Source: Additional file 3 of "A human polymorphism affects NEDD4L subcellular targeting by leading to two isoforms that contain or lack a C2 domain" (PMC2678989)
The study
The authors express fluorescently tagged NEDD4L, a ubiquitin ligase made in forms with or without a calcium-binding C2 domain, in live Xenopus laevis A6 kidney epithelial cells. They examine where it sits, how it responds to calcium, and whether it affects subunits of its substrate, the sodium channel ENaC.

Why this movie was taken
It tests the C2-containing form together with the alpha subunit of ENaC. The cell line stably expresses α-ENaC-EGFP (green; an earlier study found tagged ENaC in unidentified intracellular compartments in this system). It was transiently transfected with mCherry-NEDD4L-C2(+) (red). Blue is Hoechst 33342, a DNA stain marking nuclei. Cells were in medium with 1.97 mM calcium; 10 µM ionomycin was added to raise intracellular calcium and imaging began immediately. Single-plane confocal time lapse, 60× oil objective, 27 °C, one frame every 30 s; printed clock 0 to 420 s. Single panel, three channels overlaid. Scale not given.

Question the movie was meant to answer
After intracellular calcium is raised, does the distribution of NEDD4L-C2(+) or of α-ENaC change, and if so when and where?

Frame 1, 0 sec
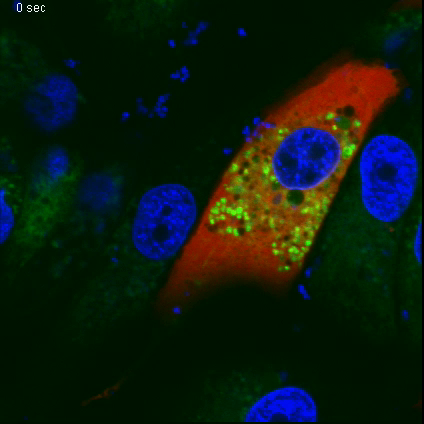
NEDD4L is a HECT-type ubiquitin ligase that restrains sodium uptake in kidney epithelium. Its WW domains bind PY motifs on ENaC subunits, and the ubiquitin it attaches marks the channel for retrieval from the membrane and degradation. The form here also carries a C2 domain; in other proteins such domains bind acidic phospholipids when calcium rises. Ionomycin, just added, carries calcium into the cytosol, so the experiment asks whether the ligase is drawn to membrane, and whether α-ENaC moves too.

At this starting point NEDD4L-C2(+) still looks like a resting, soluble protein. In the one clearly transfected cell, mCherry fills the cytoplasm out to both ends, is largely excluded from the nucleus and from round vacuoles, and forms no brighter rim at the cell edge. α-ENaC-EGFP sits mostly in bright puncta packed around the nucleus and through the central cytoplasm, with no obvious surface line. These are probably endosomal, lysosomal or other storage or degradative compartments, but no organelle marker identifies them. NEDD4L does not visibly concentrate on them, although diffuse overlap cannot exclude binding. Neighbouring cells show much weaker EGFP and little mCherry, so the ligase response must be read from this single cell.

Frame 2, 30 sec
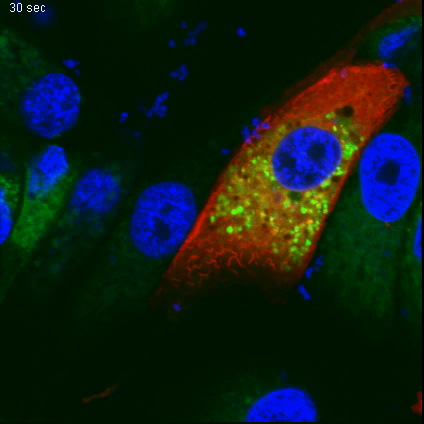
NEDD4L-C2(+) has begun leaving the cytosol for the plasma membrane within 30 s of ionomycin. mCherry now lines much of the cell's long edges, where there was no rim before, while the cytoplasm of the lower end dims clearly, the upper end only slightly and the central cytoplasm hardly at all. Short, curved strands at the lower end and small loops at the upper tip are probably surface folds or ridges coated with ligase and cut by the optical section. This speed fits existing protein being captured: incoming calcium probably lets the C2 domain bind acidic lipids on the membrane's inner face, as the isolated NEDD4L C2 domain binds phosphatidylserine (PMC11612235). Most of the ligase is still cytosolic, so recruitment has only started. The transfected cell and its nucleus have hardly moved, so capture at the membrane does not need a change in cell shape.

α-ENaC does not follow. Its puncta have shifted somewhat but stay clustered around the nucleus and central cytoplasm, with no surface line, so the ligase does not need visible channel movement to reach the membrane. Neighbouring nuclei came into sharper focus, so the plane shifted; that could alter which folds and puncta appear, and part of the dimming at the thin lower end, but hardly explains a new rim.

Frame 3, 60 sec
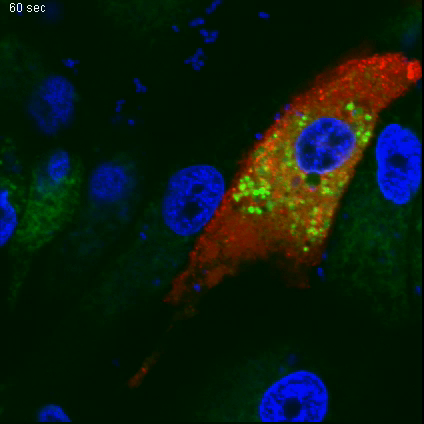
NEDD4L-C2(+) is still redistributing, and it now gathers inside the cell as well as at the surface. Bright mCherry bodies appear among the α-ENaC puncta beside the nucleus, where the ligase was nearly even at 0 s, while the surrounding cytoplasm has dimmed. The ligase may be binding internal membranes directly or riding in on endocytosed ones. At the surface the smooth rim gives way to fine grains through the upper end and a bright patch at its tip, and the curved strands at the lower end are gone. The grains could be ligase on small membrane folds or clusters seen face-on, or on vesicles near the surface; the focal plane has changed again, so the weaker rim does not show that the ligase has let go.

The cell itself is now pulling in, a step later than the first recruitment. Its upper end has narrowed, its lower margin is ragged, and the outlying mCherry piece, which a faint EGFP line has joined to the cell body since 0 s and so is its tail, lies closer to the nucleus. Nearby nuclei moved by unequal amounts, some hardly at all, which stage drift alone cannot explain. Calcium-activated actomyosin contraction is a likely cause, though not tested here.

α-ENaC puncta regroup into fewer, tighter clusters, but remain internal, with no surface line. The ligase bodies lie beside them rather than clearly on them.

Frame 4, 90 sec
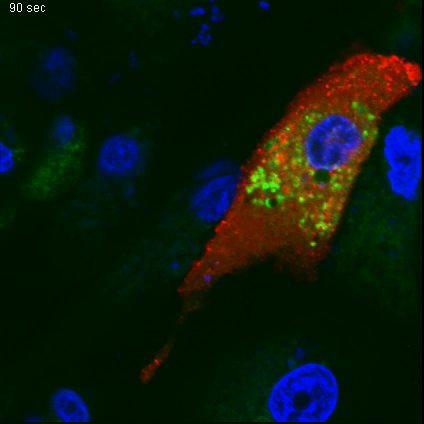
NEDD4L-C2(+) stays at the cell periphery, but now gathers into discrete spots. mCherry dots stud the long left edge and sharpen across the upper end, while the lower cytoplasm has become smooth and evenly dim. The ligase has therefore not returned to the cytosol. The spots are probably small membrane folds or ruffles formed as the cell shrinks, or ligase-rich patches or vesicles near the surface; a single plane cannot separate these.

Contraction now clearly involves the surrounding cells. Nuclei on the left shift three to five times as far as the transfected cell's own nucleus and in different directions: the nearest moves toward the transfected cell, while those farther away move mainly along its long axis or toward its upper end. The nuclei flanking the transfected cell are creased or scalloped, as if squeezed, though focus also changes. A faint mCherry strand now shows along the tail, so ligase fills or coats it as far as its tip.

α-ENaC puncta pack more tightly beside the nucleus, some around a small vacuole, but draw no surface line. The ligase bodies among them persist and sharpen, lying mostly beside the EGFP puncta, which does not establish co-recruitment.

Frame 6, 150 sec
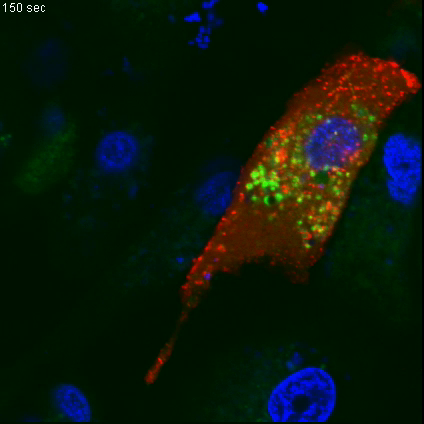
NEDD4L-C2(+) keeps condensing into membrane-associated spots instead of returning to the cytosol. Over this minute the upper end's grains become fewer, brighter and better separated as the cytoplasm around them loses roughly a fifth of its signal, so the cytosolic pool is still draining. Some grains fall into short rows, and larger spots appear along the left edge and lower tail. Rows suggest ligase on folds or ridges of the surface, but patches or vesicles remain possible. The lower cytoplasm stays evenly dim, so a diffuse pool persists.

The mCherry bodies among the α-ENaC puncta stand out more as the cytoplasm dims and brighten a little further. The plane now grazes the transfected cell's nucleus, with spots overlying it, so some of the smaller ones could be surface membrane newly in view. Most α-ENaC puncta hold their positions beside these bodies, with limited overlap and still no surface line. A thin EGFP strand now runs from the puncta beside the nucleus into the upper end; it is probably a channel-bearing tubule or a line of vesicles brought into the section, and it does not reach the cell edge as a rim.

Contraction has slowed: the transfected cell's outline and tail tip change little.

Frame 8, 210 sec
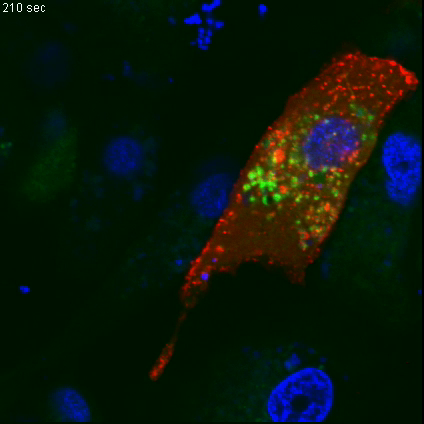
NEDD4L-C2(+) keeps its membrane pattern at 210 s while the cytosolic pool continues to drain. The mCherry rows in the upper end and the spots along the left edge and lower tail mostly keep their places, and the upper spots stand out more sharply because the cytoplasm around them loses almost another fifth of its signal in this minute. Such persistence favours ligase held on anchored folds or patches over freely moving vesicles, probably because calcium stays high while ionomycin is present. Bleaching may contribute to the cytoplasmic loss, but the spots and the left rim do not fade alongside it, which favours continued capture. A dim cytosolic pool remains.

Among the α-ENaC puncta, the mCherry body beside the nucleus stays bright and becomes more conspicuous against its surroundings, so ligase is held on an internal compartment too. The neighbouring α-ENaC clusters barely rearrange and still show no surface line.

Contraction continues mainly outside the transfected cell, whose outline changes little apart from slight drawing-in of its tail tip. Two neighbouring nuclei on the left move closer together, one rightward and one leftward, which suggests local pulling between cells rather than drift.

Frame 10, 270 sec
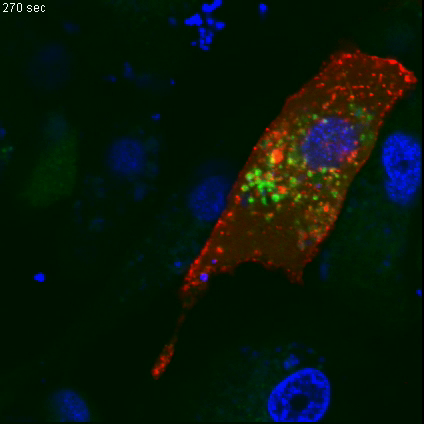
NEDD4L-C2(+) stays on membrane at 270 s, and a continuous rim is emerging as the cytosol empties. mCherry draws a thin line along most of the lower margin and, with gaps, the upper left edge. The cytoplasm beside it keeps losing signal, now by about a fifth in a minute, while the rim itself does not fade, so the contrast comes chiefly from the draining diffuse pool. The rows in the upper end and the compact body beside the nucleus persist. Isolated spots between the rows and the upper margin thin out gradually. They may be merging, flattening or leaving the optical section. Slow focal drift is likely, because puncta near the lower right edge also blur and neighbouring nuclei on the left dim.

α-ENaC keeps the same clustered, internal arrangement. Several EGFP puncta now look like small rings, which would fit channel subunit in the bounding membrane of vesicles, though sharper focus could simply have revealed this. They remain largely distinct from the brightest ligase bodies, and no surface line forms.

Contraction is now slow: the tail tip draws in slightly, and the two left neighbouring nuclei keep converging by small steps, which supports continued local pulling between cells.

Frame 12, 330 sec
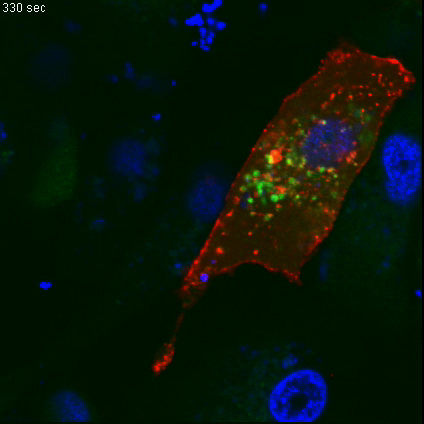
NEDD4L-C2(+) is still held at the plasma membrane at 330 s, and the mCherry line along the upper left edge and lower margin is now nearly continuous. The rim has become about twice as bright as the neighbouring cytoplasm: the cytosol has lost another quarter of its signal, while the lower margin has brightened somewhat. Bleaching alone would dim both, so transfer from cytosol to membrane probably continues, with the changing plane bringing more upright membrane into the section. Spots and rows persist in the upper end, so ligase probably coats smooth membrane as well as folds or patches. Neighbouring nuclei change in size or dim, and the grainy area by the lower right edge largely vanishes with this focal shift, so its loss is not evidence of release.

The lower margin keeps its concave arc between two projecting corners, as expected if cortical tension pulls between attachments. The tail tip and left neighbouring nuclei creep inward only slightly.

α-ENaC remains in internal clusters with no surface line, and the thin EGFP strand in the upper end has nearly faded. Some puncta lie against the compact ligase body, but contact alone does not show binding.

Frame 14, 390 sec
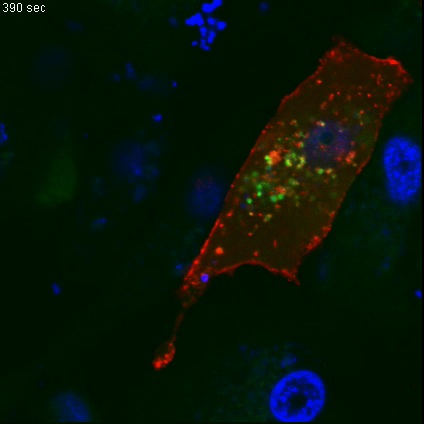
NEDD4L-C2(+) remains on the plasma membrane six and a half minutes after ionomycin, so recruitment is sustained over this recording. The mCherry line persists along the upper left edge and lower margin, and the cytoplasm stays dim, probably because calcium remains high enough to keep the C2 domain bound. Spots in the upper end become sparser and fainter, but a nucleolus-like gap appears as the transfected cell's nucleus dims, so the plane has moved and this is not clear release.

The upper margin bows gradually inward between its corners, becoming concave like the lower one. Continued cortical tension between adhesion points would explain this, while the tail hardly moves.

α-ENaC still forms no surface line. Fewer EGFP puncta are visible and many are dimmer, probably from focus or bleaching rather than degradation within a minute. The main clusters and the compact ligase body keep their places; some puncta ring a small vacuole-like space, with mixed EGFP and mCherry signal that is suggestive, not proof, of a shared compartment.

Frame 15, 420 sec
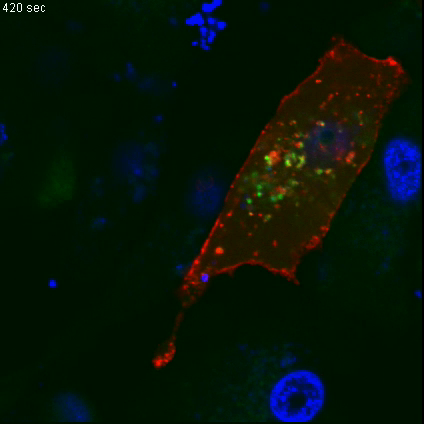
NEDD4L-C2(+) ends the recording still bound at the plasma membrane, with almost no change over these last 30 s. The mCherry line persists along the upper left edge and both concave margins, and the cytoplasm does not refill; its signal has nearly stopped falling, at about a quarter of the starting level in the upper end. The ligase therefore began moving within the first 30 s, but its cytosolic pool drained over several minutes, probably because calcium remained high. Bleaching and focus must account for part of that loss, since the cell's total mCherry signal also halved, but they cannot explain a rim that now outshines the cytoplasm. Spots near the upper right corner fade a little as that corner softens, but neighbouring nuclei also dim, so slight focal drift explains this as well as release does.

α-ENaC shows no matching response. Its clusters, including those around the vacuole-like space and against the compact ligase body, keep their places, and no surface line appears. Raised calcium thus relocates the ligase without visibly relocating this subunit, although a small surface pool of channel could go undetected. One cell, without a C2-lacking form alongside, cannot show that the C2 domain is responsible.

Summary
NEDD4L marks ENaC for removal from the membrane. At 0 s, NEDD4L-C2(+) fills the cytoplasm of the one clearly transfected cell with no rim, while α-ENaC sits in internal puncta. By 30 s after ionomycin, ligase lines much of the cell's long edges, but most of it is still cytosolic. This is fast enough for existing protein to be captured, probably by calcium-dependent C2 binding to acidic membrane lipids; the NEDD4L C2 domain binds phosphatidylserine in this way (PMC11612235). From 60 s, internal ligase bodies stand out among the α-ENaC puncta, and surface ligase resolves into grains, then brighter spots and short rows by 150 s. Their positions then hold while the cytoplasm drains steadily, falling in the upper end to roughly half its starting signal by 210 to 240 s and a quarter by 420 s. A continuous rim emerges at about 240 to 270 s and strengthens to the end. α-ENaC puncta cluster more tightly early on and look fewer and dimmer late, but form no surface line. The cell and its neighbours pull inward mostly between 30 and 90 s, after recruitment has begun, probably through actomyosin contraction. Focus shifts and overall signal loss make changes in individual spots less certain than the redistribution itself.

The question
NEDD4L-C2(+) changes distribution and α-ENaC does not visibly follow. The ligase starts moving from cytosol to cell periphery between 0 and 30 s, continues over several minutes and remains there at 420 s; the frames at 0, 30, 270 and 420 s show this best. α-ENaC stays in internal clusters near the nucleus in every frame, and its rearrangement is explicable by contraction and focus. The answer is clear for the ligase in this cell, but only partial for α-ENaC: a small surface pool, or slower removal, could be missed. Companion recordings of β-ENaC cells, with this ligase or its C943A mutant, also show early recruitment and a slowly emptying cytoplasm, so the response is not peculiar to this cell. With no C2-lacking form, calcium-free control or vehicle control here, the movie cannot prove that calcium acts through the C2 domain.

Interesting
1. NEDD4L-C2(+) also gathers on internal bodies among the α-ENaC puncta from about 60 s, including a compact one beside the nucleus that stays bright while the cytoplasm drains. It could bind endosomes directly or arrive on endocytosed membrane. Confidence is moderate that these bodies are internal, low on their route and on any sharing with α-ENaC. Organelle markers, z-stacks and blocked endocytosis would test this.

2. Ligase at the upper end forms spots and short rows that mostly persist from 150 to 210 s. These may be anchored folds, lipid patches, adhesion-linked sites or clathrin-coated pits, where NEDD4L gathers on curved membrane in HeLa cells (PMC11612235). Confidence is moderate that they are membrane-associated, low on their identity. A general membrane marker would reveal folds; lipid, adhesion and clathrin markers, or TIRF, would test the others.

3. Neighbouring nuclei move by unequal amounts, and two on the left converge after 150 s, suggesting cells pull on each other. Confidence is moderate, because focus and stage drift contribute. Myosin inhibition, with fixed beads as a drift reference, would test it and show whether the ligase spots depend on contraction.

